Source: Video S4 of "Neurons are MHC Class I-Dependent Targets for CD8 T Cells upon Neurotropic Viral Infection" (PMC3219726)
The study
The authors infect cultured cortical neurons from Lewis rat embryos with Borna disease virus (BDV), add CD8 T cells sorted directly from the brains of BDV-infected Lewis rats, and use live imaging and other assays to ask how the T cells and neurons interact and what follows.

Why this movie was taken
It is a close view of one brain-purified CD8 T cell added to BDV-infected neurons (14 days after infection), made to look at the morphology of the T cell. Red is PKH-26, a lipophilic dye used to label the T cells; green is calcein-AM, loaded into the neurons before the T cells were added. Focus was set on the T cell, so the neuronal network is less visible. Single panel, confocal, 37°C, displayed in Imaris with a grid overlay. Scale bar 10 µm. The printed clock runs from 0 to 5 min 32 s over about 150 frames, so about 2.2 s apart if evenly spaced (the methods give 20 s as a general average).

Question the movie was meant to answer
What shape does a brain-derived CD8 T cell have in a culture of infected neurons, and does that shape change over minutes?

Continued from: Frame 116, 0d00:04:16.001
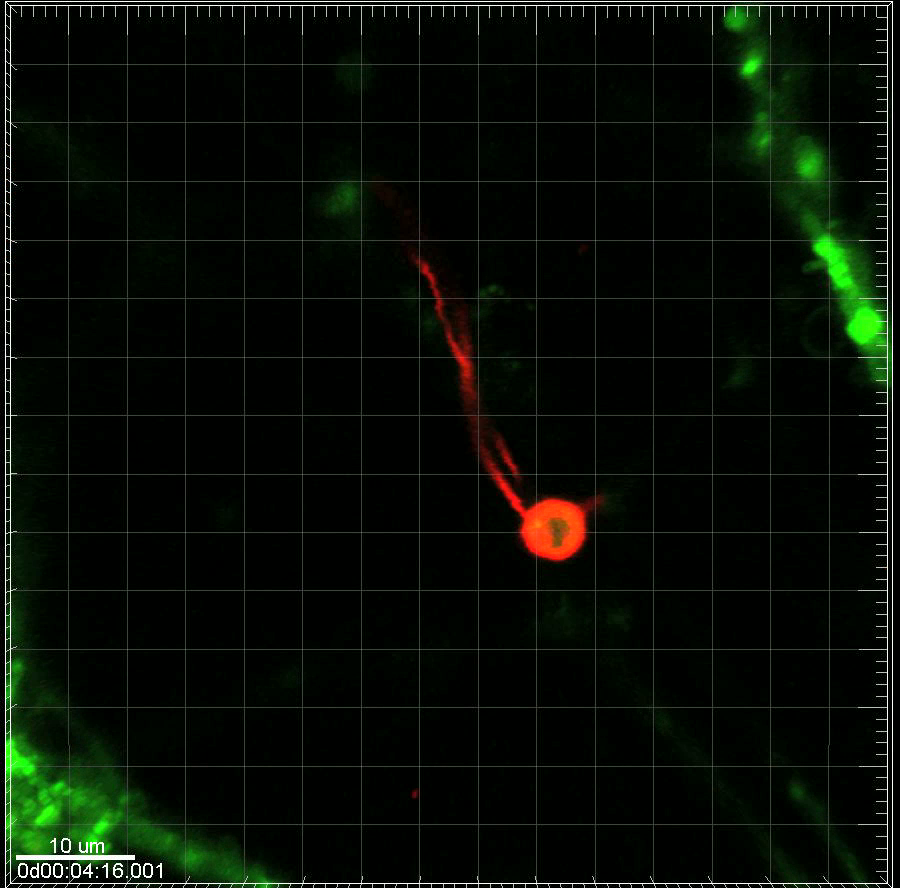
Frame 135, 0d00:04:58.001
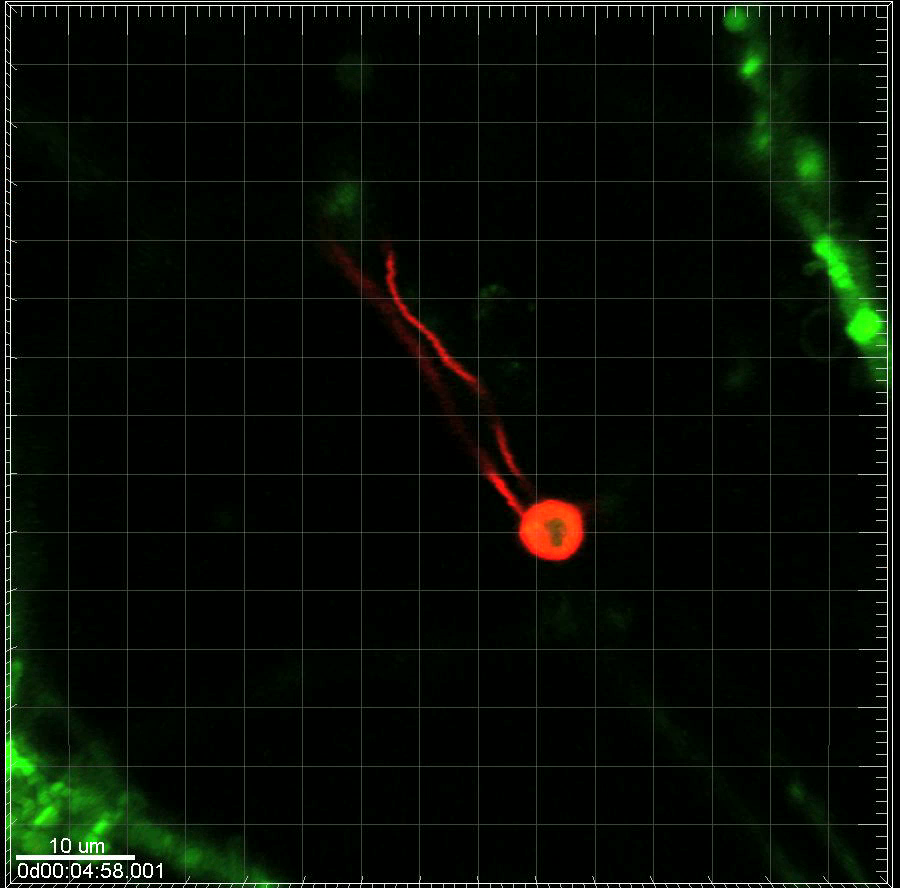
The T cell keeps its round body in place, shifting only about 0.3 µm in 42 s, while its filaments loop, cross and finally lie uncrossed. The shorter one bends into a tight hook at 4:30. By 4:36 the two cross about 16 µm out, with ends roughly 25 and 31 µm from the body. The longer tip then swings about 6 µm to the other side, and the shorter strand's sharp kink at 4:52 has become a smoother curve by 4:58.

By then each strand can be followed almost unbroken from its own root to its own tip, strong evidence for two separate extensions and not one branched process. Their lengths match the earlier estimates, so flexing without net growth still explains the changes. Until 4:40 what seems to be one loose PKH-26-positive particle drifts about 9 µm in 24 s (22 µm per minute), broadly the way the filaments point. The medium is therefore probably moving, enough to carry the second cell as it did and to sway free-ended filaments.

The longer tip again lies near the blurred calcein-filled patch, which stays still, so contact remains unproven. The short process pivots by about 30° and is barely visible by 4:58, probably tilted out of section as before.

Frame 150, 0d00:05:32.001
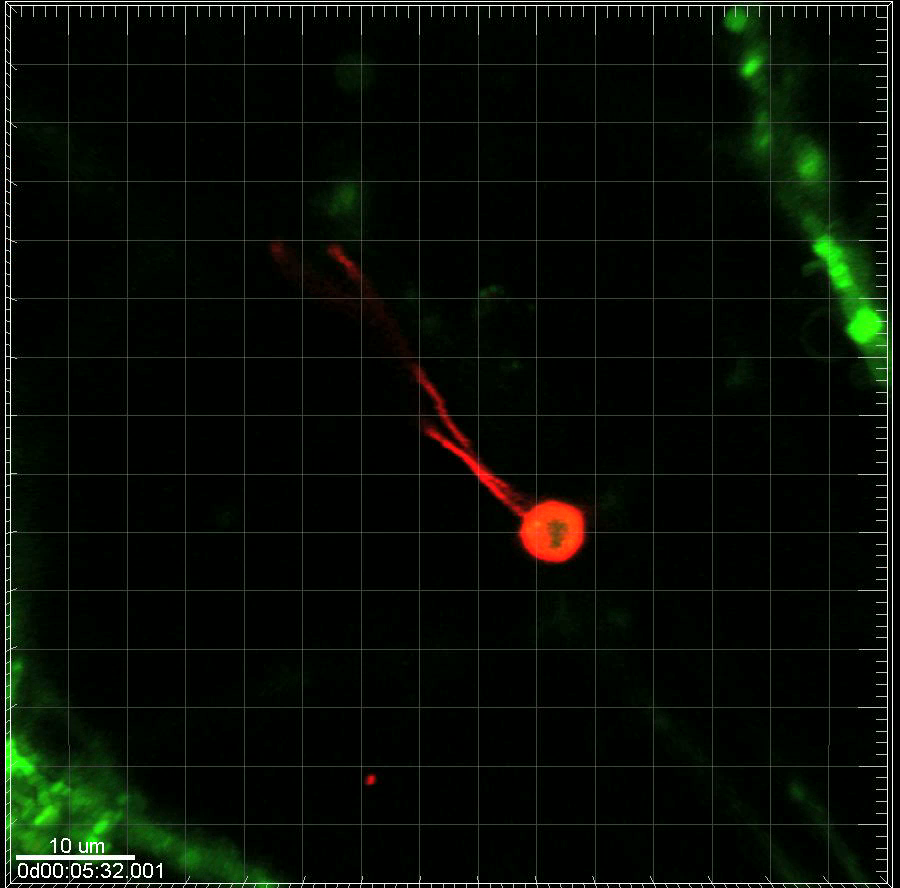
The T cell ends as it began, a parked, round body with long flexible filaments; over about 5.5 minutes it rearranges these extensions but does not spread, polarise or crawl. At 5:16 the longer filament lies almost straight and can be followed from root to tip, giving its best length estimate, about 31 µm and close to the earlier values. By 5:26 its last 4 to 5 µm bend sharply sideways, and by 5:32 this hook has gone. The other strand shows mainly near the body until two ends reappear 5 µm apart, roughly 28 and 31 µm out. Both ends lie about 5 µm to the same side of where they were at 4:58. Loose PKH-26-positive particles drift past meanwhile, outward in the filaments' general direction, and two of three veer to that same side, so a shared push from the medium probably contributes, although strand identity is uncertain where the filaments overlap. The short process is now at most a faint trace and the body has shifted about 0.4 µm, so the cell may also have tilted slightly.

The longer tip nears the blurred calcein-filled patch at 5:04, then moves away, so no lasting contact forms. Whether these filaments probe neurons, or are tethers left from earlier migration, remains open.

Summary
CD8 T cells scan other cells' MHC class I for viral peptides. Elsewhere, crawling T cells polarise with a front and uropod. The central T cell does not: from 0:00 to 5:32 its body stays round, just over 5 µm wide, and almost fixed where fine neurites appear to converge (0:46). It carries a short process of about 2 µm and two thin filaments, distinguishable at 0:24 and 4:58. They kink, loop (1:38), cross (2:42–2:52) and realign, but their fullest lengths stay about 26–31 µm. Abrupt lengthening or shortening is best explained by tilting through the focal plane, so flexing, perhaps largely passive, fits better than growth and retraction. By 5:32 both filaments have swung sideways. A second T cell crosses between 0:36 and about 3:28 at about 25 µm per minute, round and knobbly, with a short process. It probably drifts, because a loose particle later moves at a similar speed in a similar direction (4:14–4:40). A filament tip overlaps a calcein-filled patch only for seconds (3:22–3:24). Lasting contact with neurons is not shown, and the neurons' calcein pattern only fades.

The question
The movie answers this partly. The central cell has a small round body with two very long filaments and one short process (0:24, 4:58). That basic shape persists for 5.5 minutes, while the filaments change curvature and position within seconds (2:42, 5:32). Root-to-tip views near 4:58 and 5:16 support two separate extensions without net growth. The second cell also has a round body, but only a rod of about 3 µm (2:42). A companion movie of the study (Video S5) shows another round T cell with one filament, at first about 50 µm long. Three cells cannot show how common the shape is. One optical section cannot exclude small active length changes, and without uninfected cultures or other T cells at this magnification, the shape cannot be attributed to brain origin, infection or antigen.

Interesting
1. The filaments point roughly along the second cell's nearly straight path (0:50–2:42), and loose PKH-26-positive particles drift broadly the same way (4:14–5:32). PKH-26 can form particles of its own (PMC12087298), so these may be inert. A weak current probably streams free-ended filaments from an anchored body and carries an unattached cell. I am fairly confident, although uneven bending needs thermal motion or variable flow too. Stop or reverse flow, and block integrins.

2. Both long filaments root on the same side of the body, near a persistent spot rich in PKH-26 and calcein, yet keep their length. They could be retraction fibres from a former uropod, or stable sensory protrusions; I cannot choose. In Video S5 a filament about 25 µm long swells at its tip and is drawn back into the body within about 40 s. Nothing like that happens here, but such filaments can evidently retract. Image earlier, taking fast z-stacks with F-actin and tubulin reporters, and add latrunculin or nocodazole.

3. Both T cells contain calcein signal and a persistent bright PKH-26/calcein cluster (0:00, 1:52, 2:42). It could be endosomes holding dye or captured neuronal material. The clusters are probably real, but their origin is a guess, and leaked dye or channel bleed-through could contribute. Test T cells without PKH-26, washed calcein, a neuronal membrane reporter and endosome markers.

